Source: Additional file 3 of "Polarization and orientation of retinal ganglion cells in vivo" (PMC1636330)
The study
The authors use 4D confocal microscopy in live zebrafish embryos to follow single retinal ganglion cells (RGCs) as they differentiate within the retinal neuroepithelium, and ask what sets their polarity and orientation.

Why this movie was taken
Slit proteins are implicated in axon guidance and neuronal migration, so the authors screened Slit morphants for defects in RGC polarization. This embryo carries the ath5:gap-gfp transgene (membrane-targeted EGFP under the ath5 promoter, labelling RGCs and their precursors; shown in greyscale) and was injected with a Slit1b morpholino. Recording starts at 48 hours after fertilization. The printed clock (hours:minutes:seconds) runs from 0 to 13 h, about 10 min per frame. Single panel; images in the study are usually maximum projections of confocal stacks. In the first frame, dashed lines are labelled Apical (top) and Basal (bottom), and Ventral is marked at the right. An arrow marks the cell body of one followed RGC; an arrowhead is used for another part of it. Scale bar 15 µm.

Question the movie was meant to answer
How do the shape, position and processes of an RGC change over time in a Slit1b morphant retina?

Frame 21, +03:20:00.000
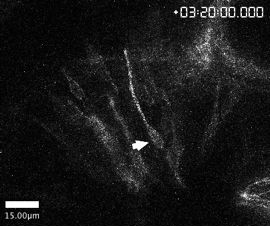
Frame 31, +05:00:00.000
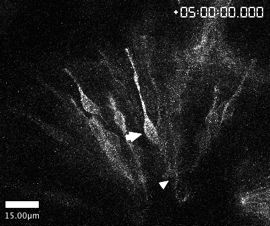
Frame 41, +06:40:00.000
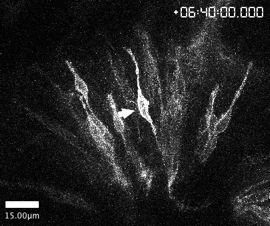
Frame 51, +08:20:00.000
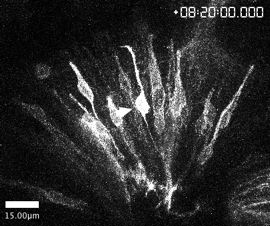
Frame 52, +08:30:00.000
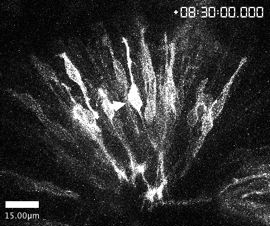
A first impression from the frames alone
The followed cell reverses its soma about 15 µm apically after basal translocation while its basal process lengthens. In the frames the soma moves basally until 01:40, holds near that depth to about 04:10, then climbs to mid-depth by about 07:00. The apical tip stays nearly fixed, the apical process shortens and thickens, and the adjacent spindle holds its depth, so whole-tissue drift is a poor explanation. From other work, a newborn RGC soma normally moves basally and stays. The simultaneous basal outgrowth uncouples soma placement from process extension. Possible causes (inference) are pull from a retained, contractile apical process, weak basal anchorage, or a different ath5-lineage identity such as a photoreceptor precursor, horizontal or amacrine cell, or a progenitor still in interkinetic movement.

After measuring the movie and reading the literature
Young retinal neuron body climbs back up
In a zebrafish retina with reduced Slit1b, one of four tracked young cells clearly slid its cell body about 17 µm back towards the outer surface while still attached there and, by the authors' account, with its axon already growing, a move that one of the paper's plots shows but the text I read does not mention.

First, what could not be tested: there is no stage-matched control, no second Slit1b morphant movie, no 3D data, no fate marker and no rescue. So neither cell identity nor dependence on Slit1b is established.

Newborn zebrafish ganglion cells normally slide the soma to the basal side, release the apical surface and stay there. The question was whether the arrowed cell in this Slit1b morphant reverses after arriving.

It does. Its soma sat 45.8±0.9 µm along the cell axis in frames 17-26 and 28.7±1.0 µm in frames 42-51, a 17 µm apical move mostly between 04:20 and 07:00. The apical tip moved by less than 1 µm on average and the basal end stayed near 70 µm. A soma moving between two fixed ends is hard to explain by drift or whole-cell tilt. The only obvious jump in the recording, at frame 52, comes later.

The count is small: 1 of 4 tracked cells. One neighbour made a smaller 7 µm apical move, the adjacent spindle perhaps 5 µm with a noisy track, and the right-hand cell went basal first. Another Slit1b cell, in Figure 6f, stays at mid-depth with its axon, so 1 of 2 author-identified axon-bearing morphant cells reverses. The basal process mostly 'lengthens' because the soma backs away, and apical thickening is confounded by rising GFP.

In non-morphant movies, 0 of 3 marked RGCs in S2 and S5 obviously reversed, judged by eye; S6 was viewed without counting. These begin about 16 h younger.

The paper contains the movement. Figure 4b, apparently this cell, shows the soma rising from about 25 to 40 µm above the basal surface. The text read uses it for delayed retraction and delayed nuclear movement, not reversal. Figure 5 was not opened.

My preferred explanation, an inference, is that a cell still anchored at both ends has not fixed its soma position, so the soma slides, perhaps helped by crowding. The chief rival is identity: wild-type horizontal cells, many from the ath5 lineage, go about 25 µm basally then 21 µm apically, though as multipolar cells, whereas this one stays bipolar and attached. Contractile pull and weak basal anchorage are untested.

So this is one real, plotted but undiscussed movement, resembling known two-way migration in the same lineage. It matters only if the cell is truly an RGC and other morphant cells repeat it. The later paper on Slit1b-Robo3, cited in a check, could not be opened and may already report it.

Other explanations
1. Different ath5-lineage fate, such as horizontal, amacrine or photoreceptor precursor (about 33%). For: late stage, ath5 is not RGC-exclusive, and horizontal cells travel about 25 µm basally then 21.3 µm apically in wild type; zebrafish photoreceptor precursors were seen more basally before apically. Against: the authors call it an RGC with an axon; horizontal cells return as multipolar cells, this cell stays bipolar and attached. The axon overlaps neighbouring processes in projection, so its assignment rests on the authors' 4D data. No fate marker was used.
2. Progenitor in interkinetic movement (about 5%). No rounding or division was noticed in the frames viewed, but late frames are crowded; a basal axon is reported.
3. Projection, tilt or regional deformation (about 9%). Fixed ends and unequal neighbours argue against it; depth cannot be recovered from the projection.
4. Identity swap between cells (under 3%). Process and soma are continuous in frame-by-frame crops.
5. Morpholino toxicity or general delay as underlying cause: compatible with any of the above and untested; the paper reports smaller heads and eyes.
6. Active pulling by a contractile apical process, or weak basal anchorage: nothing in the movie tests either.

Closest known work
Nearest opened: PMC4529032 (Chow 2015; passages): in wild type, retinal inhibitory neurons move about 25 µm basally, then horizontal cells return about 21 µm apically. Same: reversal of similar size, in a class that mostly expresses ath5. Differs: multipolar cells, not RGCs, no Slit1b knockdown. Left as new: the same kind of reversal in one bipolar, apically attached cell that the authors identify as an axon-bearing RGC.
PMC1636330 (source; passages): plots the movement in Fig. 4b but discusses delay.
PMC5767219 (review; passages): summarises Icha 2016, with fast basal translocation then random fine positioning of RGCs, usually ending as axons grow; photoreceptor precursors found basally before apically. No 17 µm return of an attached RGC in the passages read.
PMC8356022 (mouse photoreceptor nuclei; abstract only): repeated apical translocations; different cell and species.
PMC4823885 (passages): RGC cilia; cites Wong 2012 on Slit1b-Robo3 and N-cadherin in apical retraction.
Wong 2012, Icha 2016 and Suzuki 2013 were not opened; Wong 2012 is the likeliest place for an earlier report.

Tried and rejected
Unseeded soma tracking jumped onto the apical process and was discarded. Whole-field drift, the clip jump at frame 52 and foreshortening do not explain the climb. A rule that all neighbours climb together was rejected: the right-hand cell moved basally first. A rule that axon-bearing Slit1b cells generally reverse was rejected on Fig. 6f. Searches for the Slit1b-Robo3, RGC translocation and photoreceptor bidirectional-migration papers did not return them. Not run because no data exist: stage-matched control, second morphant movie, 3D depth, fate markers, rescue, laser cut.

